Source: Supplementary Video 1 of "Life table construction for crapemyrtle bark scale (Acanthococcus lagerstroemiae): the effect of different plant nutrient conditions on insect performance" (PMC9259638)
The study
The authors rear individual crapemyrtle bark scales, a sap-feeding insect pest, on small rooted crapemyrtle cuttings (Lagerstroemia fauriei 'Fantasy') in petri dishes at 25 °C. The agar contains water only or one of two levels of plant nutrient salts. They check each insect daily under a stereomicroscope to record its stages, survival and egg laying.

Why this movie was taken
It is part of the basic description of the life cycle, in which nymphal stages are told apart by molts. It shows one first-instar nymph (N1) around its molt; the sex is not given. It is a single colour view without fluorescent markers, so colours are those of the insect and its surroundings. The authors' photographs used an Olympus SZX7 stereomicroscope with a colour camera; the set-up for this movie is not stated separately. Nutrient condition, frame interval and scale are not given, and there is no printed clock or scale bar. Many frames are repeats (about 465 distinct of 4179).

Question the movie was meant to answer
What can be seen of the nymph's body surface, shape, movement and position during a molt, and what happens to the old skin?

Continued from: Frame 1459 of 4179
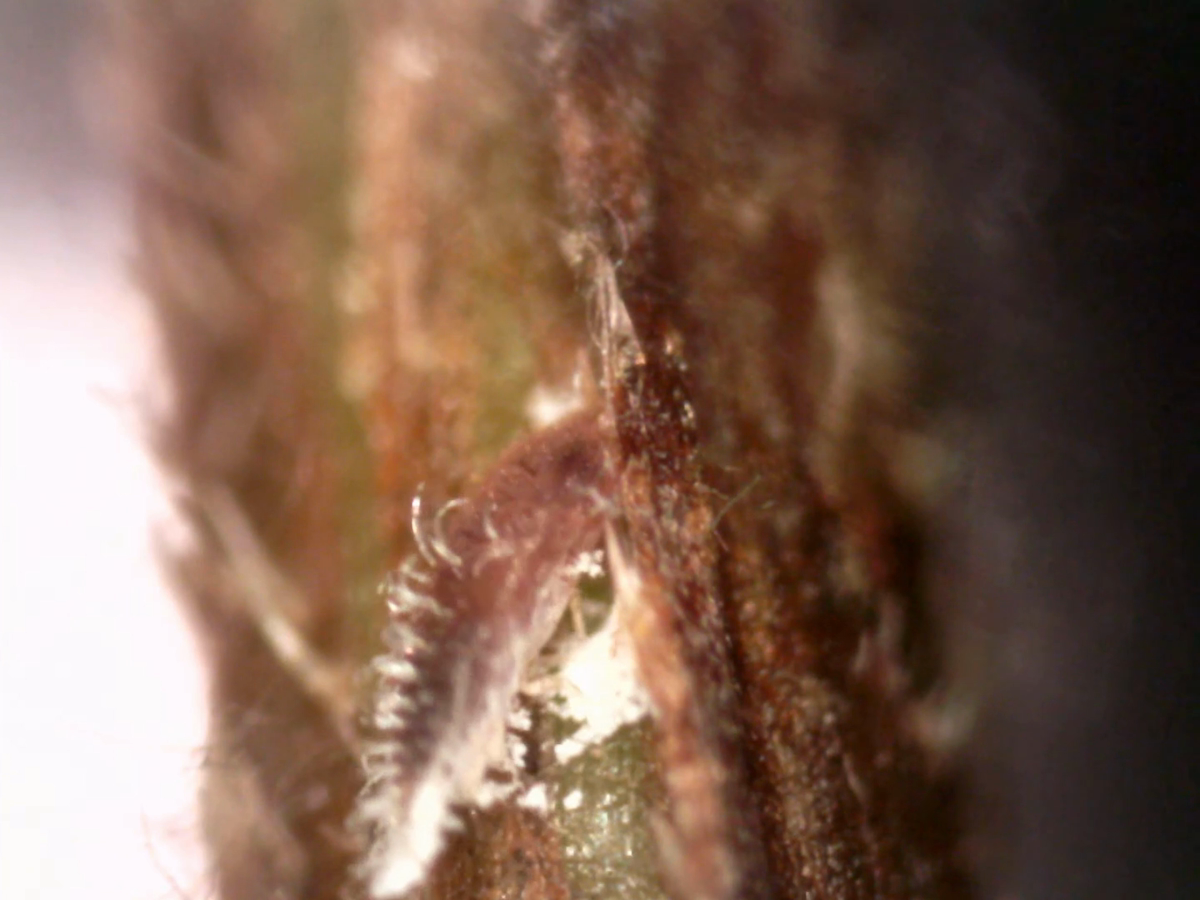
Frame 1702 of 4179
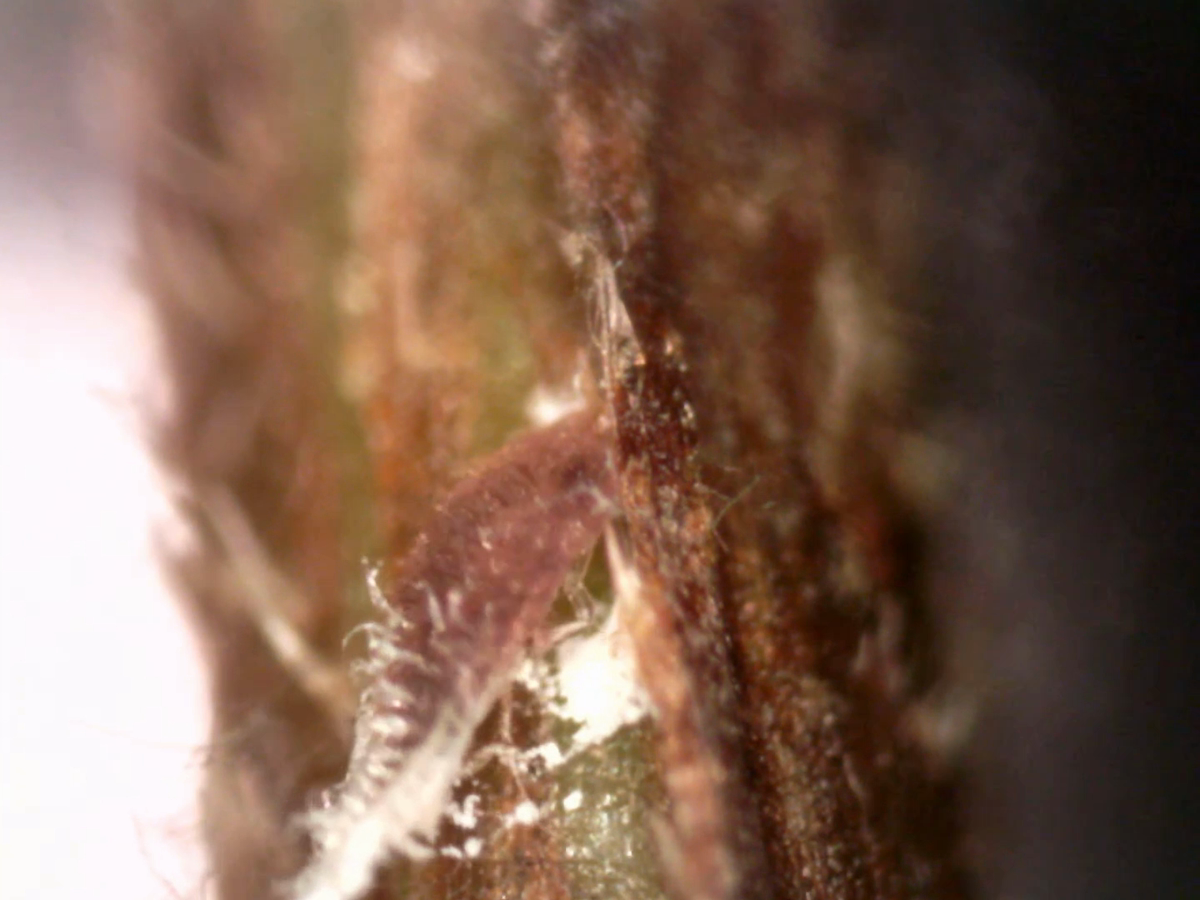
The nymph is sloughing its old skin rearward and is apparently drawing new legs out of the old ones. The foremost long setae retreat from the anchored front end, quickly at first and then more slowly, leaving a longer stretch of reddish surface. This surface stays plump rather than thinning, and small pale points dot it. These may be the new cuticle's own short, still unwaxed setae, which would argue against a stretched old membrane, though some could be glints.

Two kinds of appendage show between the flank and the wax. The brownish, jointed ones move rearward with the spiny skin, by nearly the same distance as its foremost setae, and then hang stiffly from it, so they are probably the old leg cuticle. Glassy, pale ones emerge from the freed flank from about frame 1560, just ahead of the skin's rim. They lengthen and bend sharply while their far ends still lie at the rim, which fits soft new legs being pulled from their old sheaths, rather than legs already pushing.

The spine-bearing part moves back as an ordered sleeve, its pale tip passing out of view. Its rear looks narrow and whitish, perhaps emptying skin, but wax is equally possible. No torn edge is resolved.

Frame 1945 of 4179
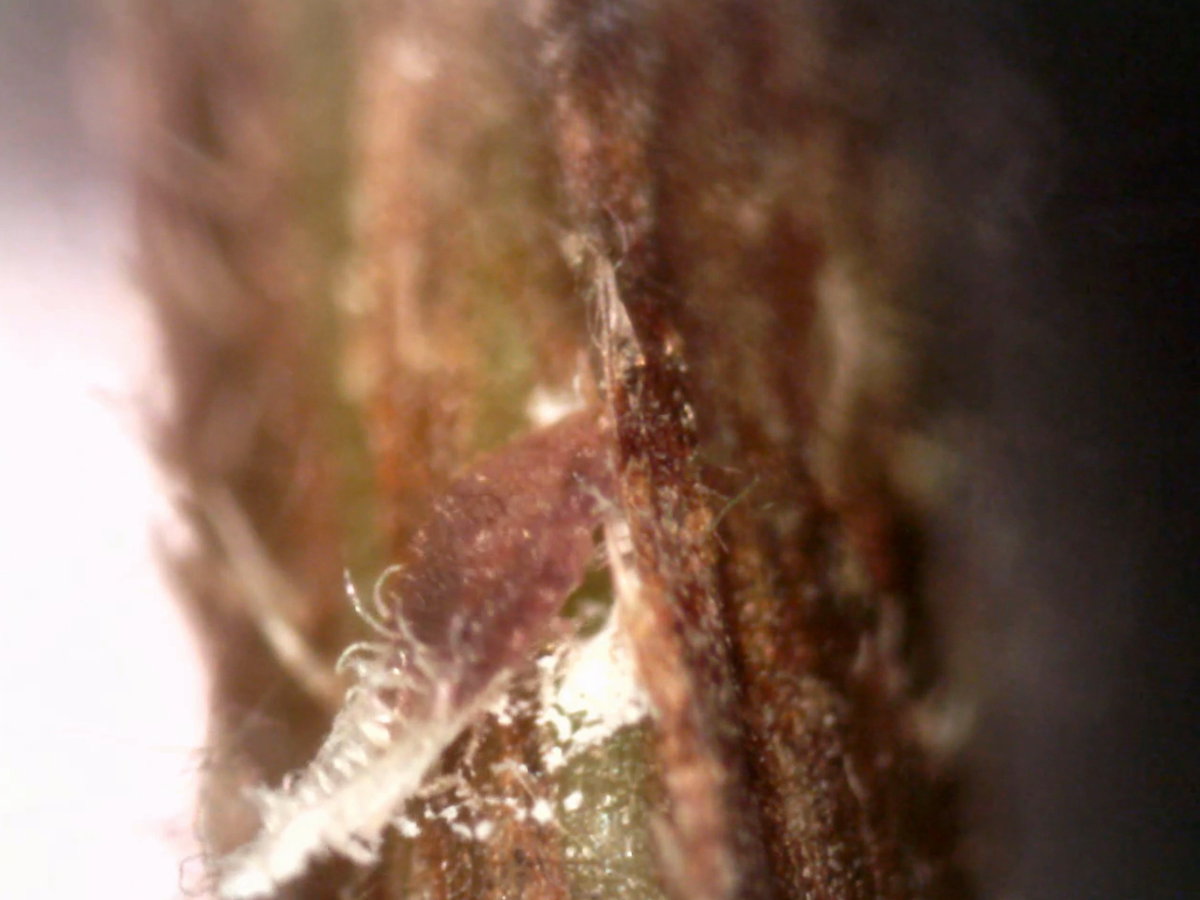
The nymph is now drawing its body out of the old skin, which is emptying into a narrow, pale sleeve. At the start, reddish tissue still reached well back between the spine rows; now the colour nearly ends at the foremost long setae, and the rows behind them are whitish and close together. That settles the doubt at frame 1702: the pale rear is mostly shed cuticle with its wax-coated setae, not just wax.

Almost at once, by about frame 1716, one of the glassy new legs comes away from the rim and reaches forward to the bark ridge, where it may gain a hold. The sleeve then swings sharply outward and partly back, after which its setal rim creeps rearward more slowly while the front end stays wedged. Body-wall contractions and blood pressure probably shift the body forward inside the sleeve in small steps. The freed part stays plump, and its short pale points persist as its outline changes, supporting new, unwaxed setae rather than glints. The legs then pass largely out of view beneath the flank, so how much they pull is unknown. The sleeve remains attached, with the abdomen's tip probably still inside.

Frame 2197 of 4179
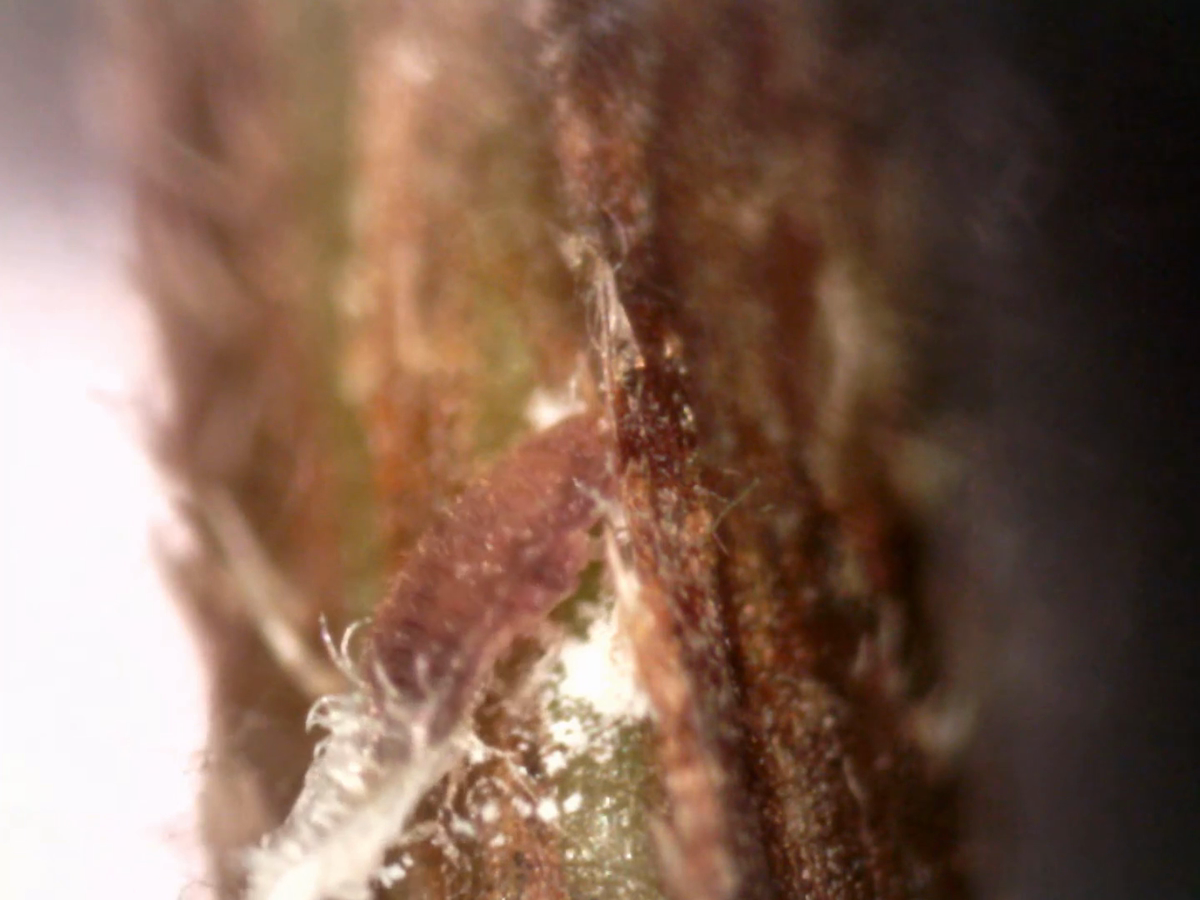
The nymph pauses, then frees another short length of its body in one burst and works another pair of new legs loose. For about two-thirds of the interval the old skin's rim barely moves on the body, and the sleeve only drifts slightly toward the ridge. The sleeve then swings outward and partly back while the freed part lengthens, slims and arches, ending with the rim farther rearward and the front end still lodged in the crevice.

During the burst, from about frame 2165, slender pale limbs stretch between the flank and the skin's rim, and by the end at least one reaches toward the wax instead. They are probably rear legs leaving their sheaths, while the stiff, empty-looking old legs stay on the sleeve.

Lengthening with narrowing fits body-wall muscles squeezing a blood-filled body whose new cuticle is still soft, though some rolling could also make it look thinner. Scalloped bulges along the flank are probably body segments, and short pale points line both margins, further supporting new setae.

The sleeve looks more crumpled near its rim, as if less filled. Dark reddish tissue still enters it, so the abdomen's tip is probably not yet free.

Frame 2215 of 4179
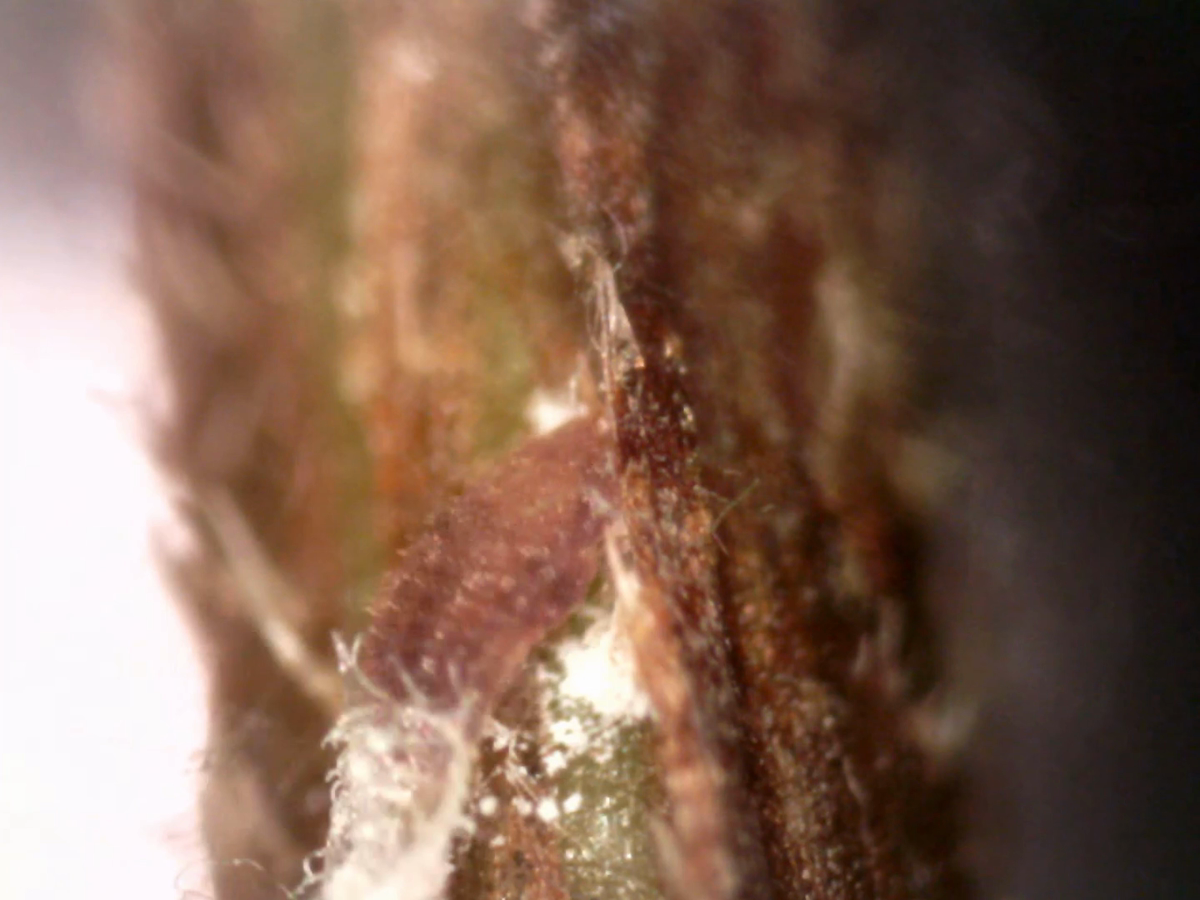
The nymph bends back toward the bark ridge, carrying the old skin with it, with no clear gain in freed length. After a nearly still start, the hanging sleeve makes one quick swing to lie almost in line with the stem, while the front end stays wedged in the crevice and the skin's rim keeps about the same distance from it. Body-wall muscles on the ridge-facing side probably shorten while those opposite relax, as a recovery stroke after the outward swing.

The freed body becomes broader and its scalloped flank smoother, so the slimming at frame 2197 was at least partly temporary, from contraction or rolling rather than lasting stretch. The sleeve also turns to show a broader, translucent face with its spine rows, which supports some rolling.

Dark tissue now nearly stops at the rim, with only a faint reddish tint behind it. Little of the abdomen probably remains inside, although the changed angle could hide some, and the skin is still attached.

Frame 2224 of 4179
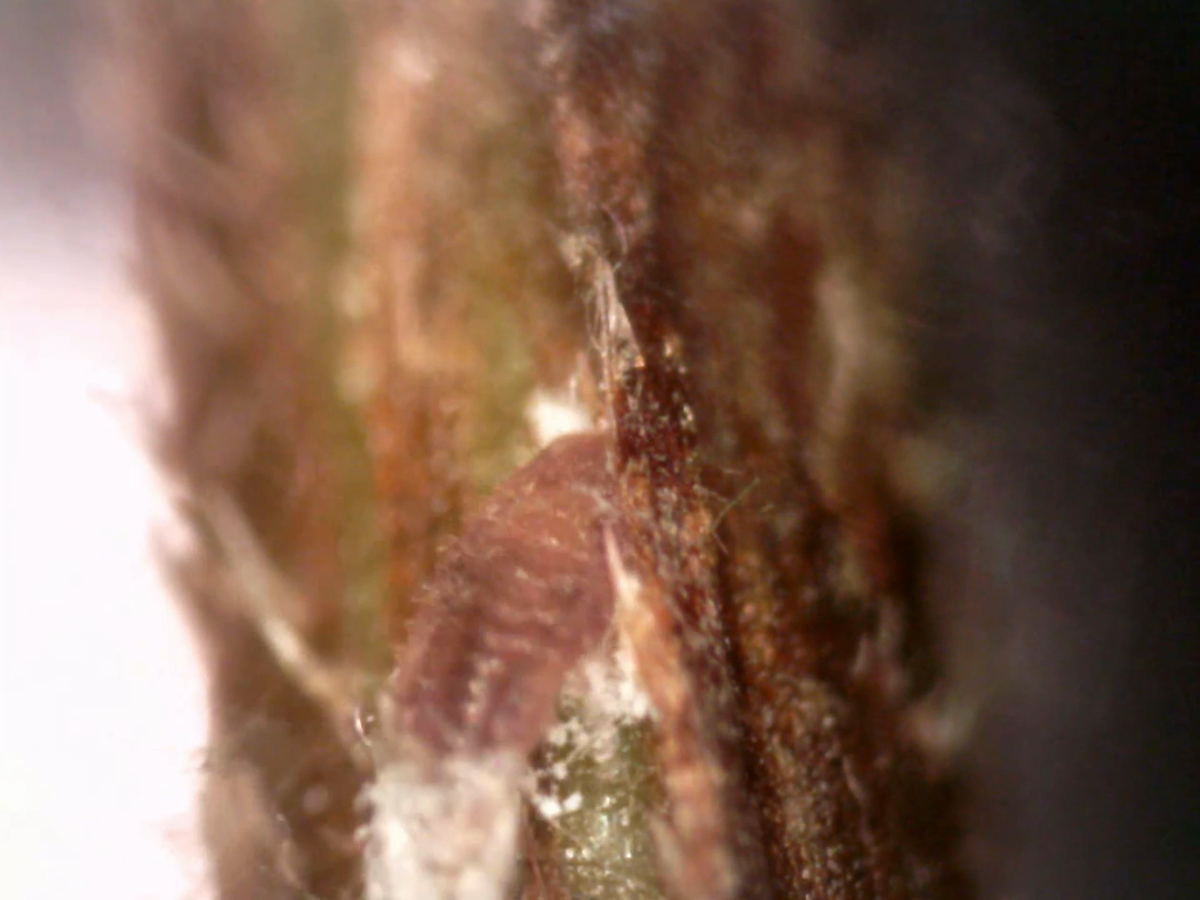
The nymph keeps bending back toward the bark ridge and rolls as it does so, repositioning more than extruding. It first slips slightly rearward, its front end drawing back a little from the white pad. The rear then sweeps toward the ridge, so the flank closes over part of the waxy gap and the old skin hangs nearly in line with the stem. Freed length hardly changes, since rim and body travel together. Muscles shortening on the ridge-facing side probably make the bend and set up another outward stroke.

The roll brings segmental cross-folds into view, with a lengthwise row of pale points among them. Such regular, repeated spacing on a moving body strengthens the reading of new setae on segmented new cuticle. The folds probably show soft cuticle gathering as the segments shorten.

Dark tissue still ends near the rim, but the rim is now out of focus, so whether the abdomen's tip is free cannot be judged. The skin remains attached.

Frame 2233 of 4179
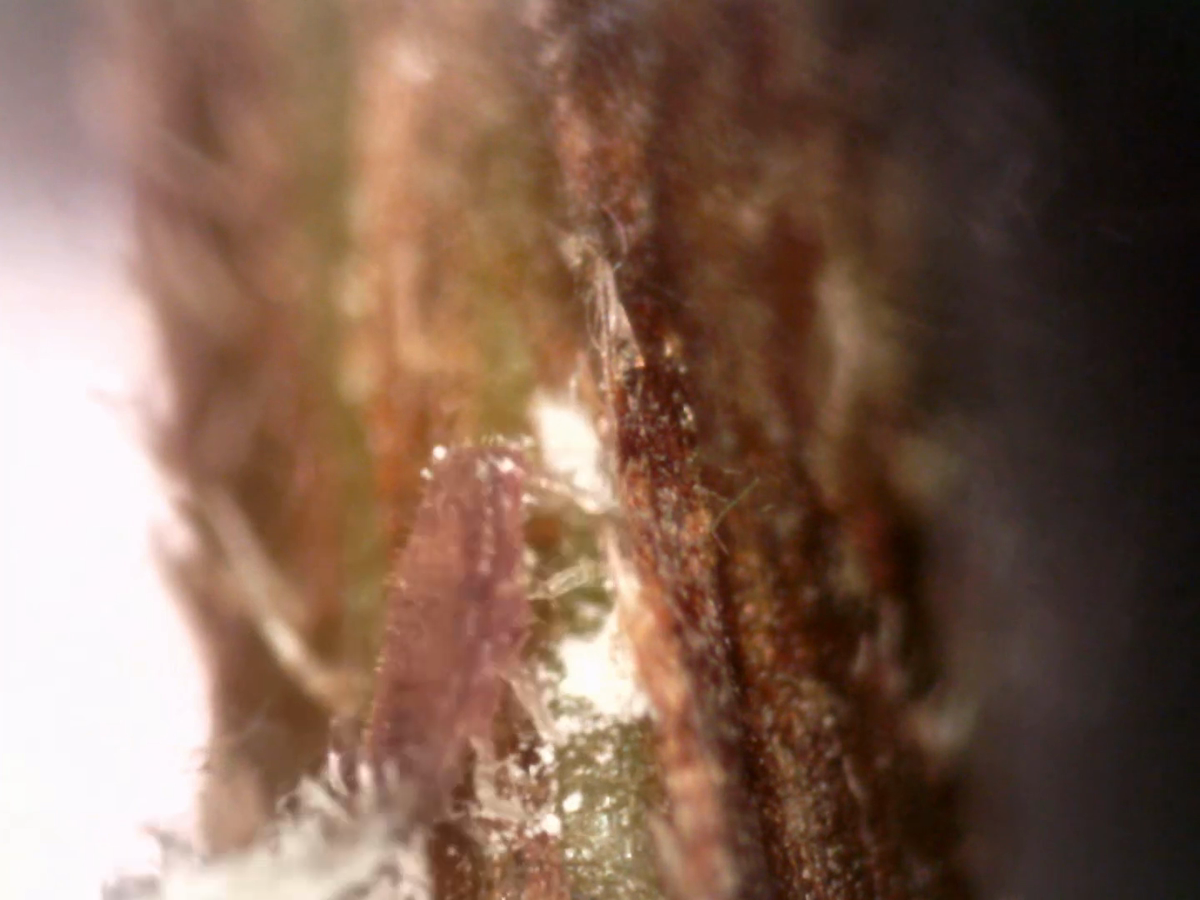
The nymph has pulled its front end out of the crevice and turned partly onto its side, so it is no longer wedged there while it sheds. The blunt front now stands clear of the ridge with the white pad exposed beside it, and the body looks much narrower. Rolling into a side view probably explains most of that narrowing, with muscle contraction adding some. The change is abrupt, so its exact path is not resolved.

The turn exposes several slender, pale appendages reaching from the flank toward the ridge. At least the middle one looks like a jointed leg, strengthening the reading at frame 1702; the foremost could be a leg or an antenna. They are probably soft new limbs seeking grip, which could replace the crevice as an anchor.

The old skin has swung outward, bending sharply where it meets the body, and its waxy setae splay. Freed length changes little, and reddish tissue still meets the rim, so shedding is not visibly complete.

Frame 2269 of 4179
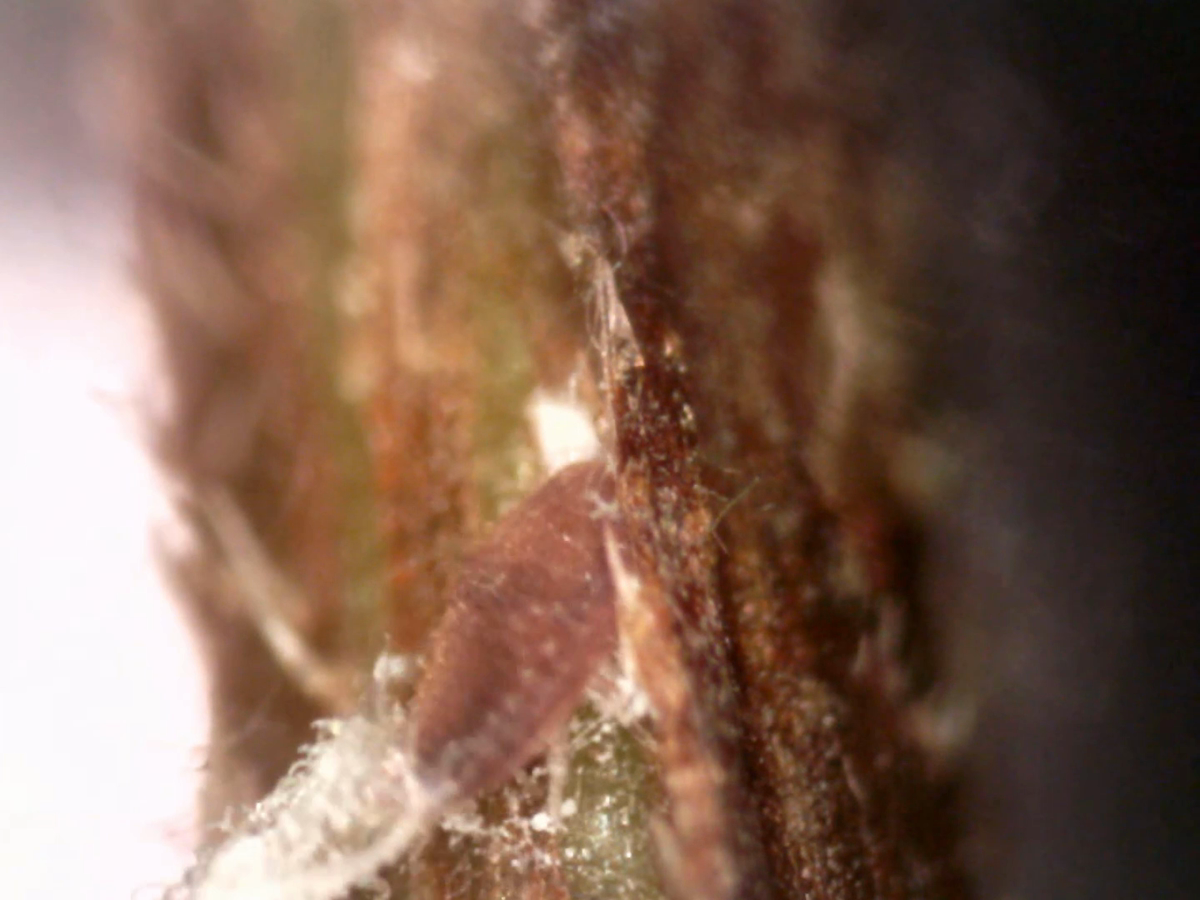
The nymph re-anchors its front end against the bark ridge and works its abdomen almost out of the old skin. It first rolls from its side back onto its belly, hiding most of the legs, and presses its front under the white pad; the loss of anchorage at frame 2233 was therefore brief. A small pale appendage tip at the ridge is probably a leg or antenna, perhaps gripping.

The body then flexes out and partly back while the rim still encircles a broad abdomen. In a late, quick stroke the skin swings outward, and the abdomen now narrows to a tip at the rim. The skin beyond it looks crumpled and empty, joined by a narrow, pale connection. Body-wall muscles probably pull the tapering rear free against this hold, though tilt may exaggerate the taper.

With the back in view, pale points stand in regular rows across the segments, strongly supporting new setae. The last attachment has not visibly broken.

